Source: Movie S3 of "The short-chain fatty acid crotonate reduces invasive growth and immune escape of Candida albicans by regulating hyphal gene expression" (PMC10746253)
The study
The authors add crotonate, a short-chain fatty acid used to study histone crotonylation, to the yeast C. albicans, alone or with mouse macrophages, and examine cell shape, gene expression and interaction with the macrophages.

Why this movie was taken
To follow fungal cells growing without macrophages in an acidic liquid medium at 37°C, with or without 10 mM crotonate. The strain is probably wild-type SC5314. The file caption says CAS medium (casamino acids, pH 5.9-6.0), but the main text cites Movie S3 for M199 medium (glucose, pH 5.4), so the medium is not certain. Transmitted-light images, no fluorescent marker; 20x objective, one image every 15 min for 5 h. Each frame seen is a single field with no condition label. The two conditions may be shown one after the other, with the clock restarting; which comes first is not stated. Printed clock, apparently hours:minutes, reads 01:00 in the first usable frame and 05:00 in the last. Scale bar 100 µm.

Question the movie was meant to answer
How do the shape and growth of the cells change over time, and do they differ with crotonate?

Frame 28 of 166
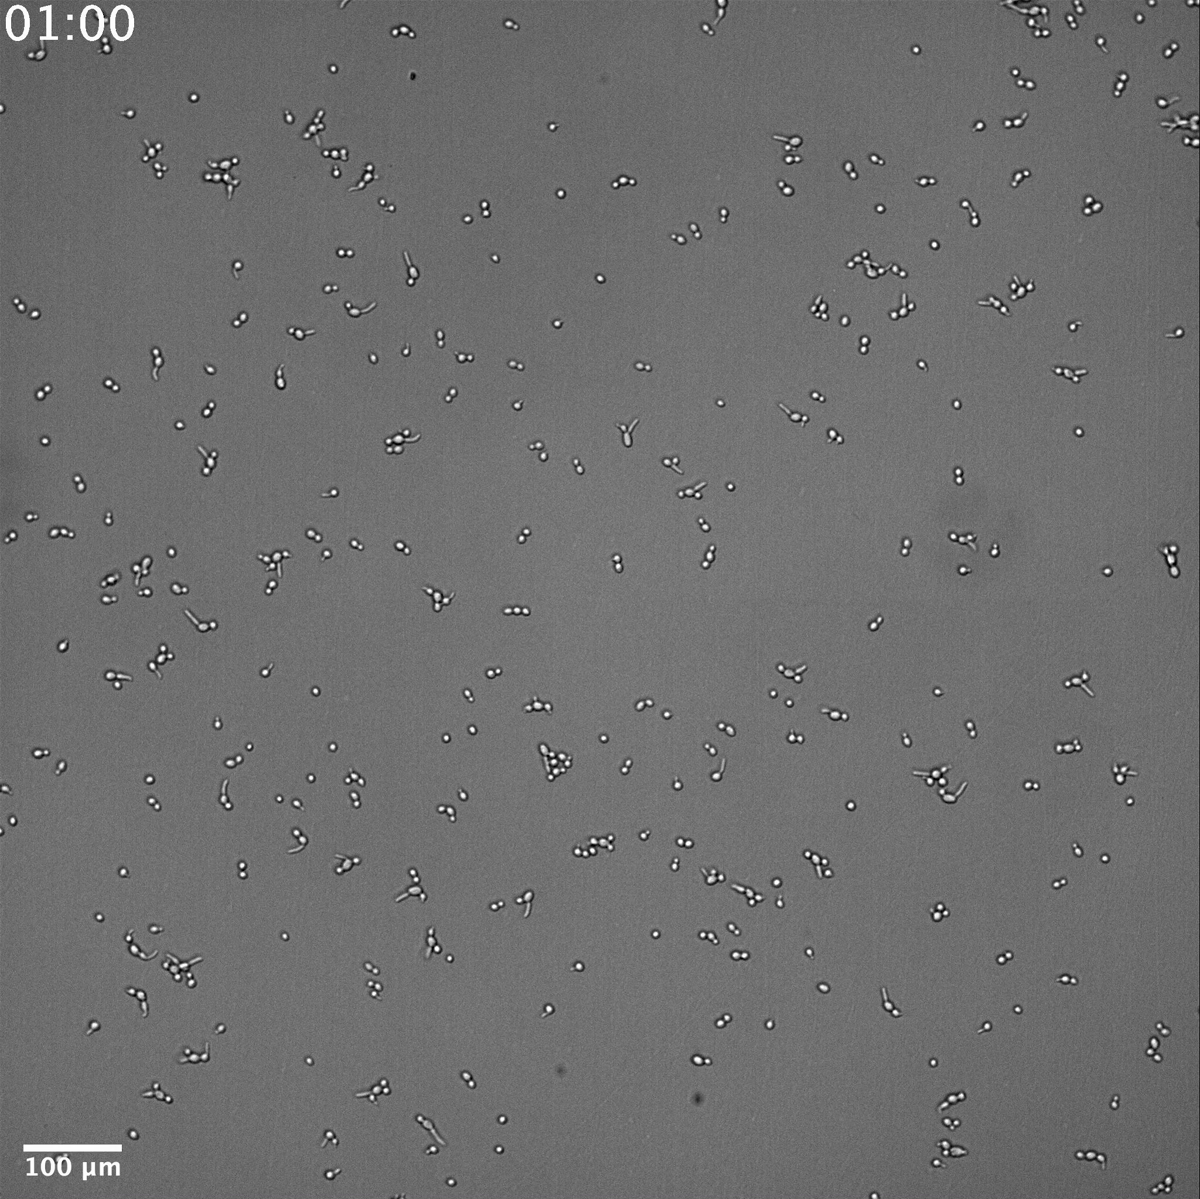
The system is Candida albicans SC5314, a fungus that grows either as budding yeast or as hyphae. In a yeast cell, growth is polarised only briefly before the bud swells into an oval. In a hypha, a persistent tip cluster of secretory vesicles (the Spitzenkörper) keeps delivering membrane and wall-building enzymes to one spot, so the cell extends as a tube. From other work, 37°C promotes this switch through Ras1–cAMP–PKA signalling and regulators such as Efg1, while acidic medium restrains it. The opening title card gives 2% CAS medium at 37°C without crotonate, so this first series is the control and shows how far amino-acid medium alone drives the switch.

At 01:00 the population is mixed and early in its response. Many cells are still single ovals or mother–bud pairs, but a sizeable minority have sent out narrow, nearly parallel-sided germ tubes, the longest roughly 20 µm. Several tubes come from mothers that still carry round buds, so these cells have probably redirected growth to a new site after budding as yeast. The unevenness may reflect differences in cell-cycle stage or nutritional history.

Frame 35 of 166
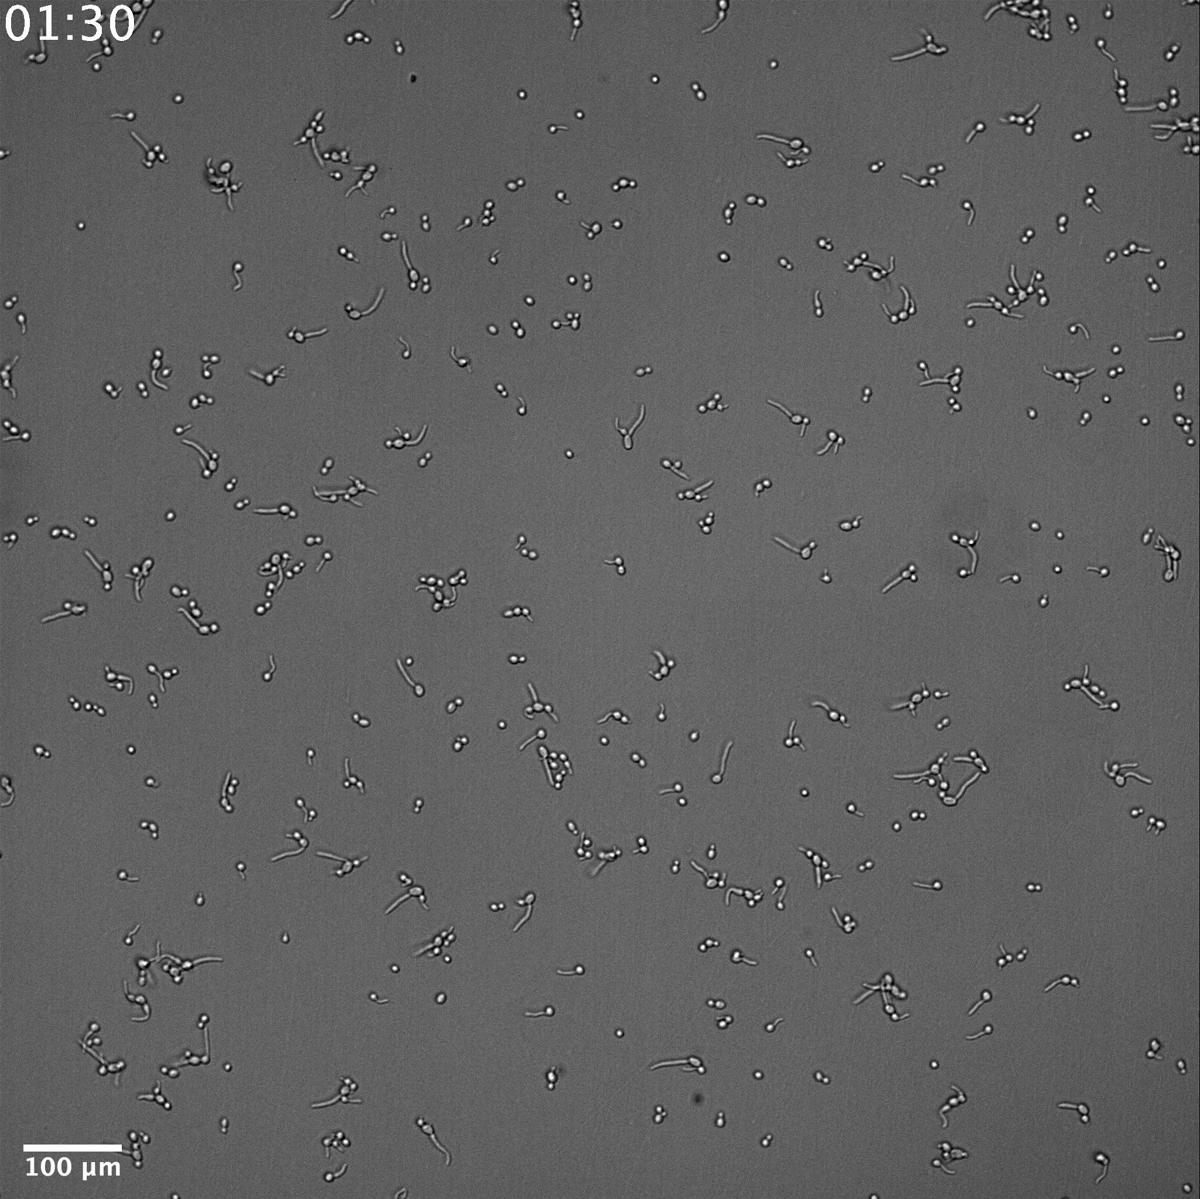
The germ tubes are now in sustained tip growth, and more cells have joined the hyphal programme. Cells that stay in place show it best: their tubes gain about 10–20 µm in 30 minutes (roughly 0.3–0.6 µm/min), and the longest now reach about 40 µm, while the mothers hardly change size. This fits secretion held at one apex rather than spread over the surface, which would make a bud swell. The tubes stay narrow without obvious constrictions, so they look like true hyphae rather than pseudohyphae, although septa cannot be resolved. Several bend, so the growth site is probably shifting slightly across the tip.

Short new tubes on small ovals show that initiation is still staggered, and many round cells and mother–bud pairs remain. Loose cells move and arrive in the field, so crowding and new multi-tube clusters, such as the one around a tubed mother, cannot be read as division or branching. If this medium restrains filamentation, the restraint is only partial here.

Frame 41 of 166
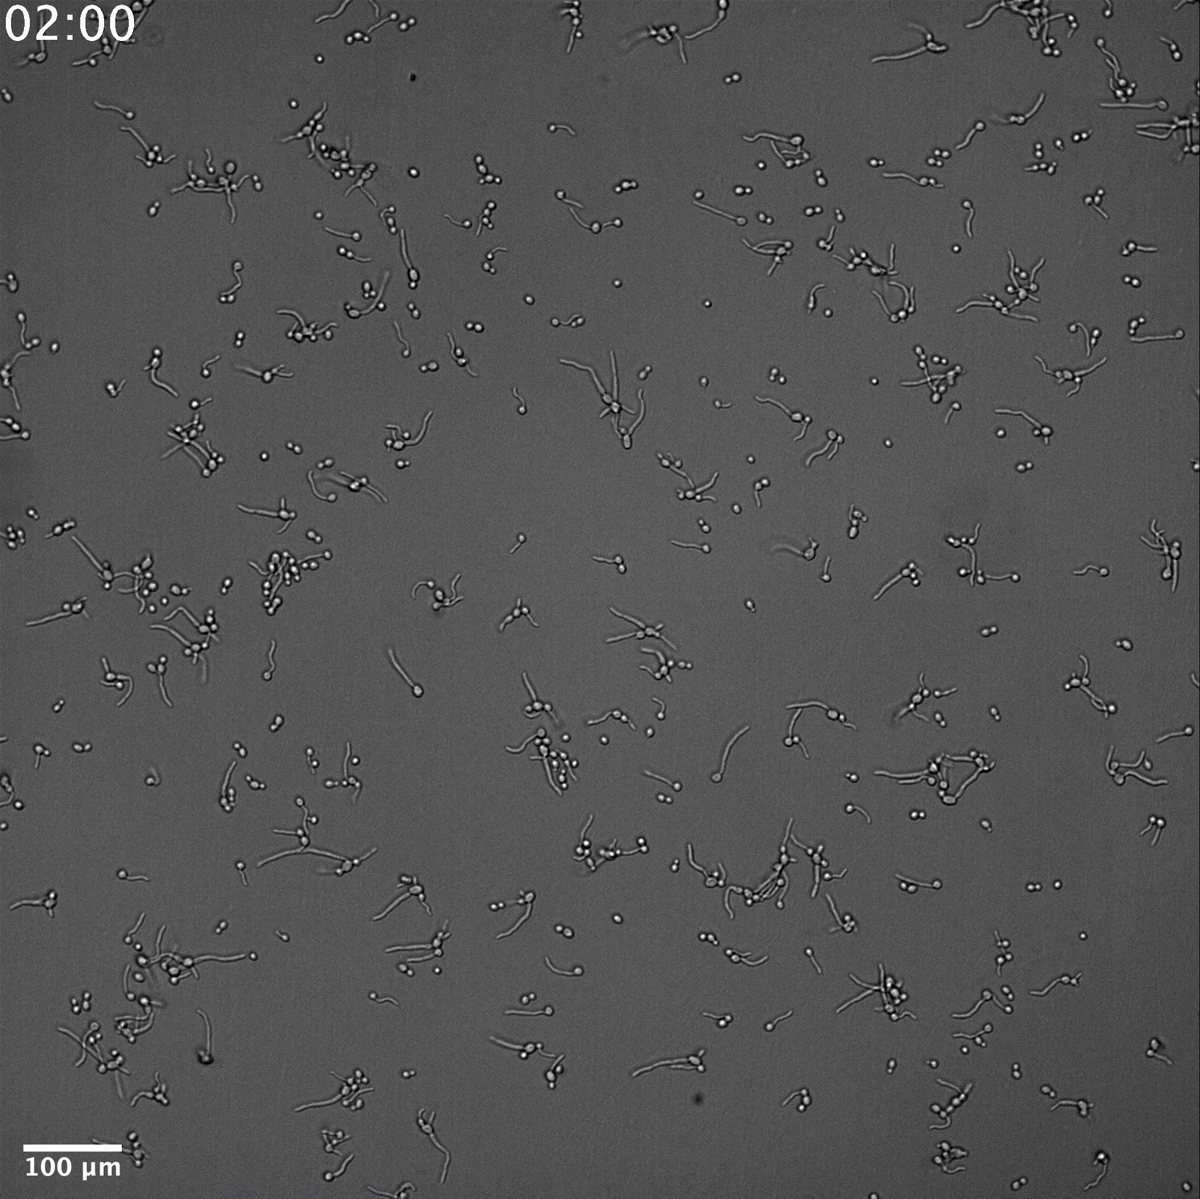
Tip growth continues at much the same pace, so the tubed cells are committed to elongation rather than making one brief polarised burst. Isolated cells that stay put add roughly 12–20 µm in 30 minutes (about 0.4–0.7 µm/min), and the longest single tubes now reach about 60–70 µm. Widths stay nearly constant and the mother ovals barely enlarge, so new wall is still going to the apex.

Some mothers now support two growing sites: one with a long tube is extending a second from its opposite end, where only a stub showed before. Its first tube has also met a neighbour's tube; this is contact, with no evidence of fusion.

Responses remain split. Some yeast pairs that stay in place still have no tube beside actively extending neighbours, so differences between cells in readiness probably matter as well as the shared medium. Several large multi-tube clusters appear within one 15-minute step, too fast for this growth rate, so these are filaments that drifted in or settled, not new branching.

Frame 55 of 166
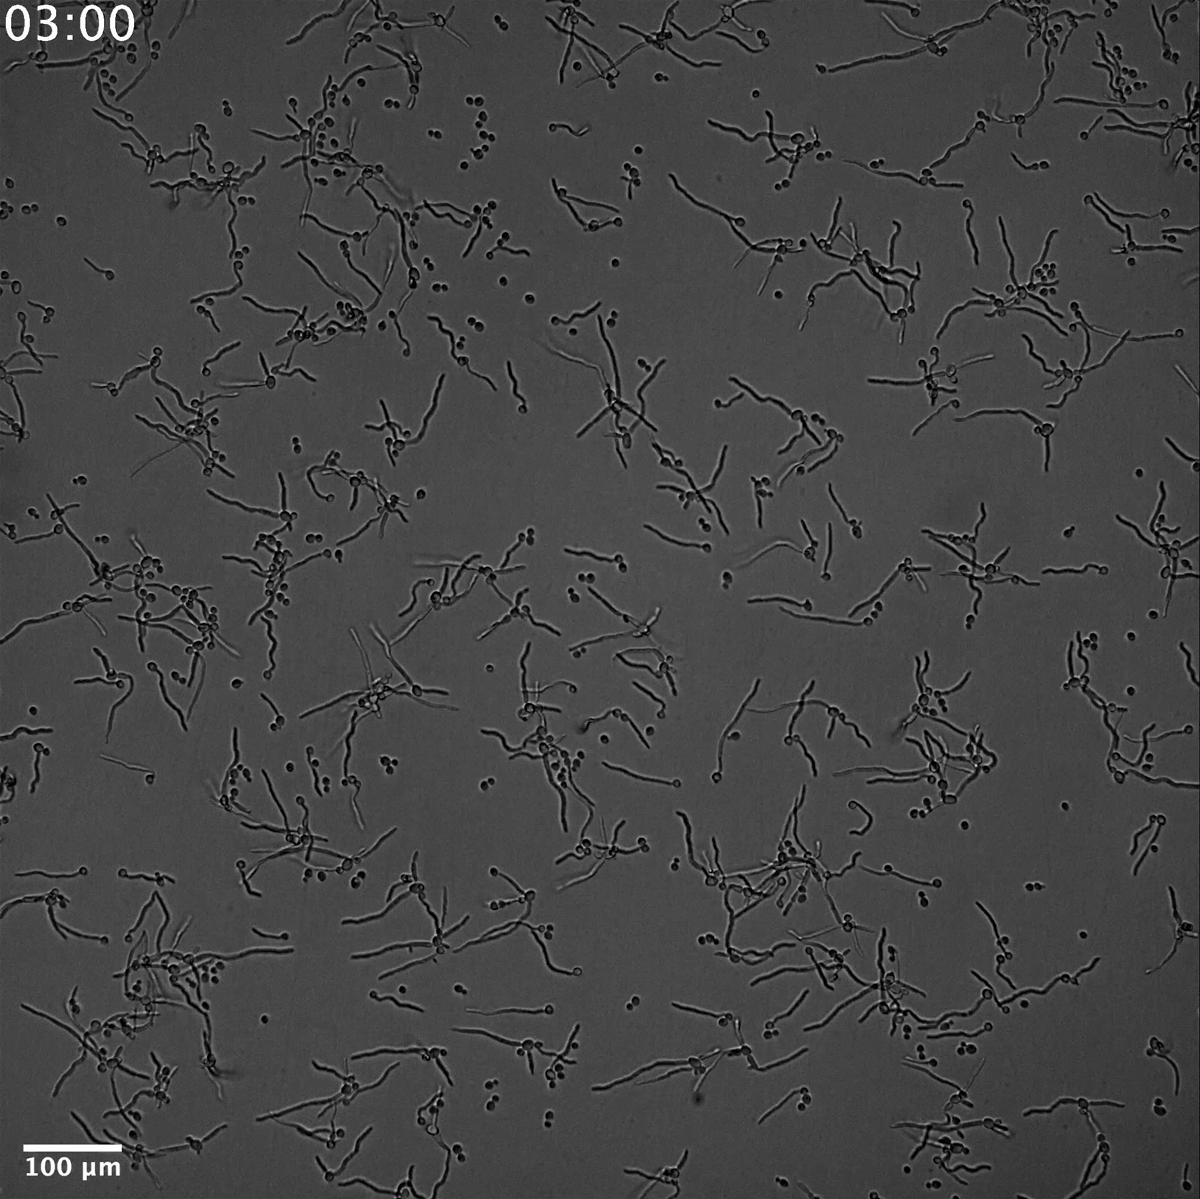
The hyphal programme is holding: the tubes keep elongating at a roughly constant rate, and more growing tips now share the work. Isolated cells that stay put add about 30–45 µm in the hour (0.5–0.75 µm/min), and one single tube now reaches about 100 µm. Constant rather than accelerating extension suggests that each apex is limited by how fast it can receive vesicles and build wall. In other work, older hyphal compartments become vacuolated as cytoplasm moves forward, letting length outpace cytoplasm synthesis; vacuoles cannot be resolved here.

One mother has turned an opposite-end stub into a second tube of about 40 µm while its first also lengthened, so the two sites grow together. Most new complexity comes from such tubes, overlap and arriving filaments; I see no clear side branch.

At least one stationary yeast pair still has no tube, so the split response persists. The darker cells and pale, thin filaments reflect focus, not altered cell contents or thinner tubes.

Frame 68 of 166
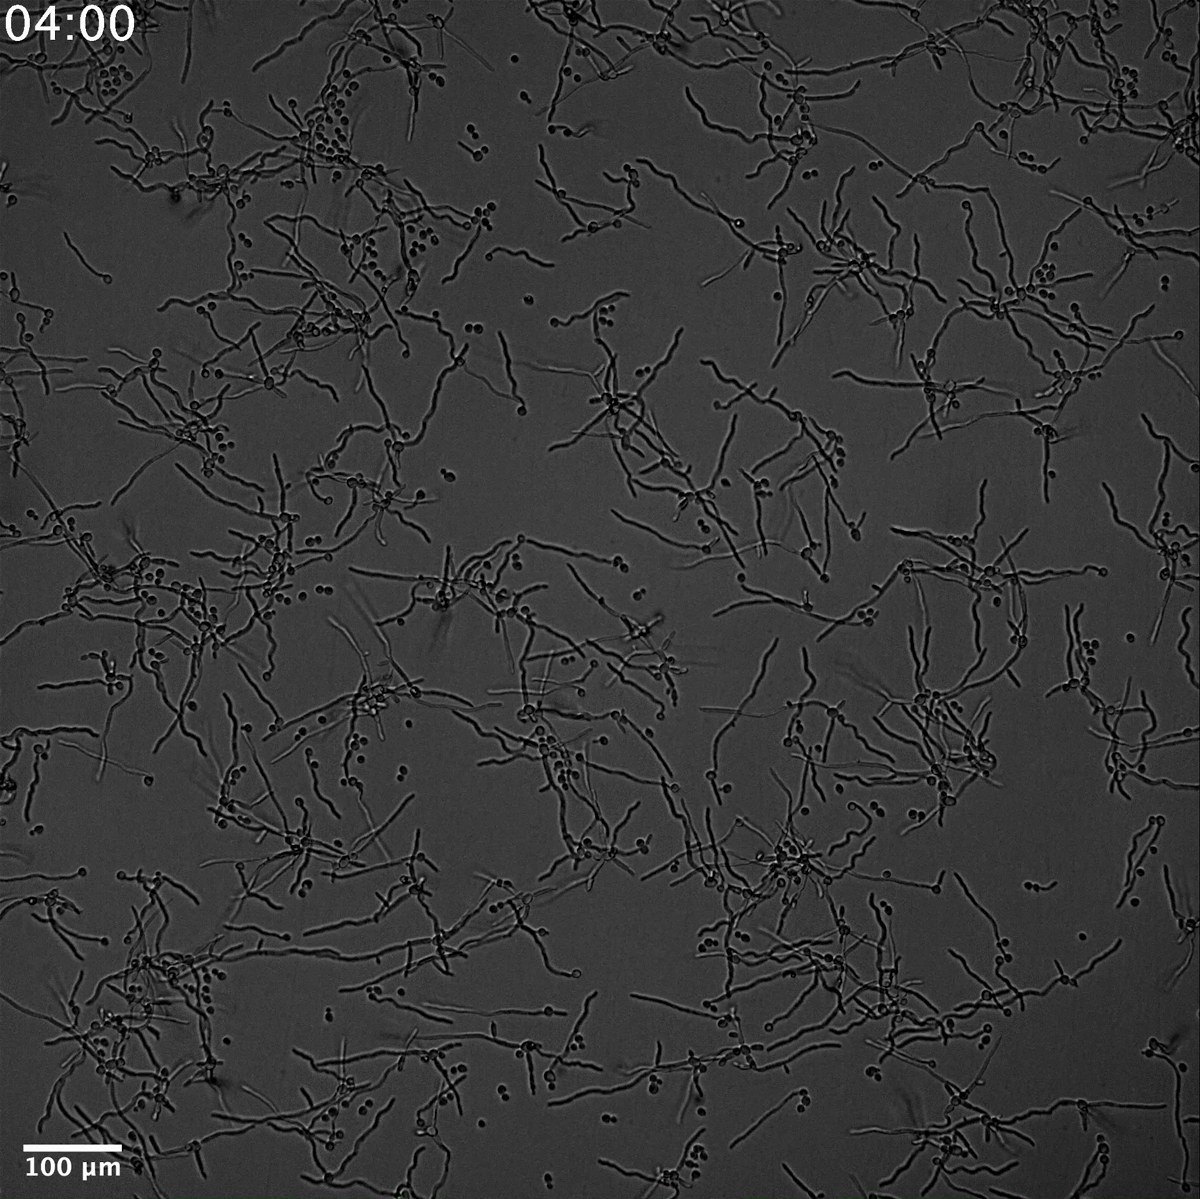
The fungus is still elongating at a steady rate, and its filaments are now crossing into a loose network. Isolated tubes gain about 30–40 µm over the hour (roughly 0.5–0.65 µm/min), close to the earlier pace, so neither nutrient supply nor crowding is visibly slowing the tips. New wall is still going to the apices, since mothers stay about the same size and the tubes stay narrow.

Recruitment also continues: a yeast pair that had kept its place beside active neighbours has sent out a short tube of about 20 µm. At least some of the non-responders were therefore late rather than unable to switch, perhaps waiting on the cell cycle or on slower signalling. Other round cells persist without tubes.

The hyphae have also begun to open side sites. On one settled filament a nub appears behind the tip at 03:15 and lengthens in place to about 15 µm by 04:00, so it is an outgrowth of the hypha, probably a first branch, rather than a settled cell. It adds only about 3–7 µm per 15 minutes, so the main apex still takes most of the material. Much of the new density is probably arrival: one forked filament joins a cluster within a single 15-minute step.

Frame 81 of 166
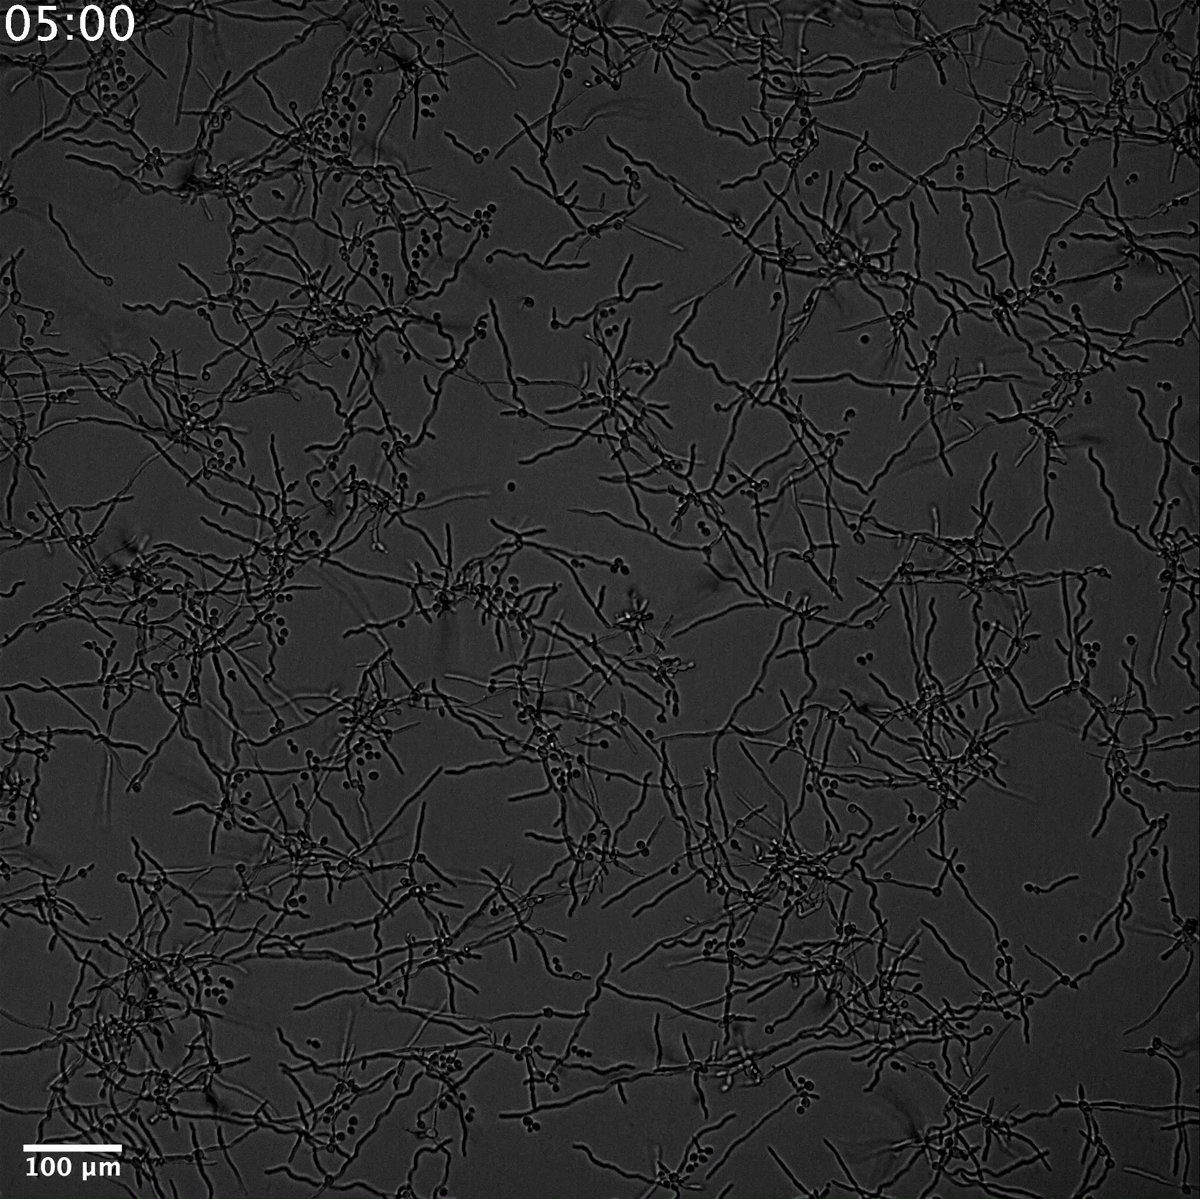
By the end of this five-hour series, tip growth has not entered a plateau, and the fungus has turned much of the scattered population into a loose hyphal network. Isolated tubes add about 30–45 µm over the hour (0.5–0.75 µm/min), as in earlier intervals, while their mother ovals stay the same size. Supply to the apices therefore still appears sufficient despite the greater density.

The late responder has roughly doubled its short tube, so delayed cells also sustain polarised growth once they start. A few stationary round cells still have no tube. Two filaments growing toward each other have closed the gap between them, so some links arise by extension and contact, but fusion is not shown.

Side growth is now clear on several filaments: one hypha has a second, newer nub between its first branch and the mother, and on another a nub has lengthened in place to about 25 µm with parallel sides, as a true branch would. Other short projections may be secondary buds or settled cells. This series has no crotonate, so acidic medium restrains filamentation only partly at most, and the network is the baseline for judging the treated cells.

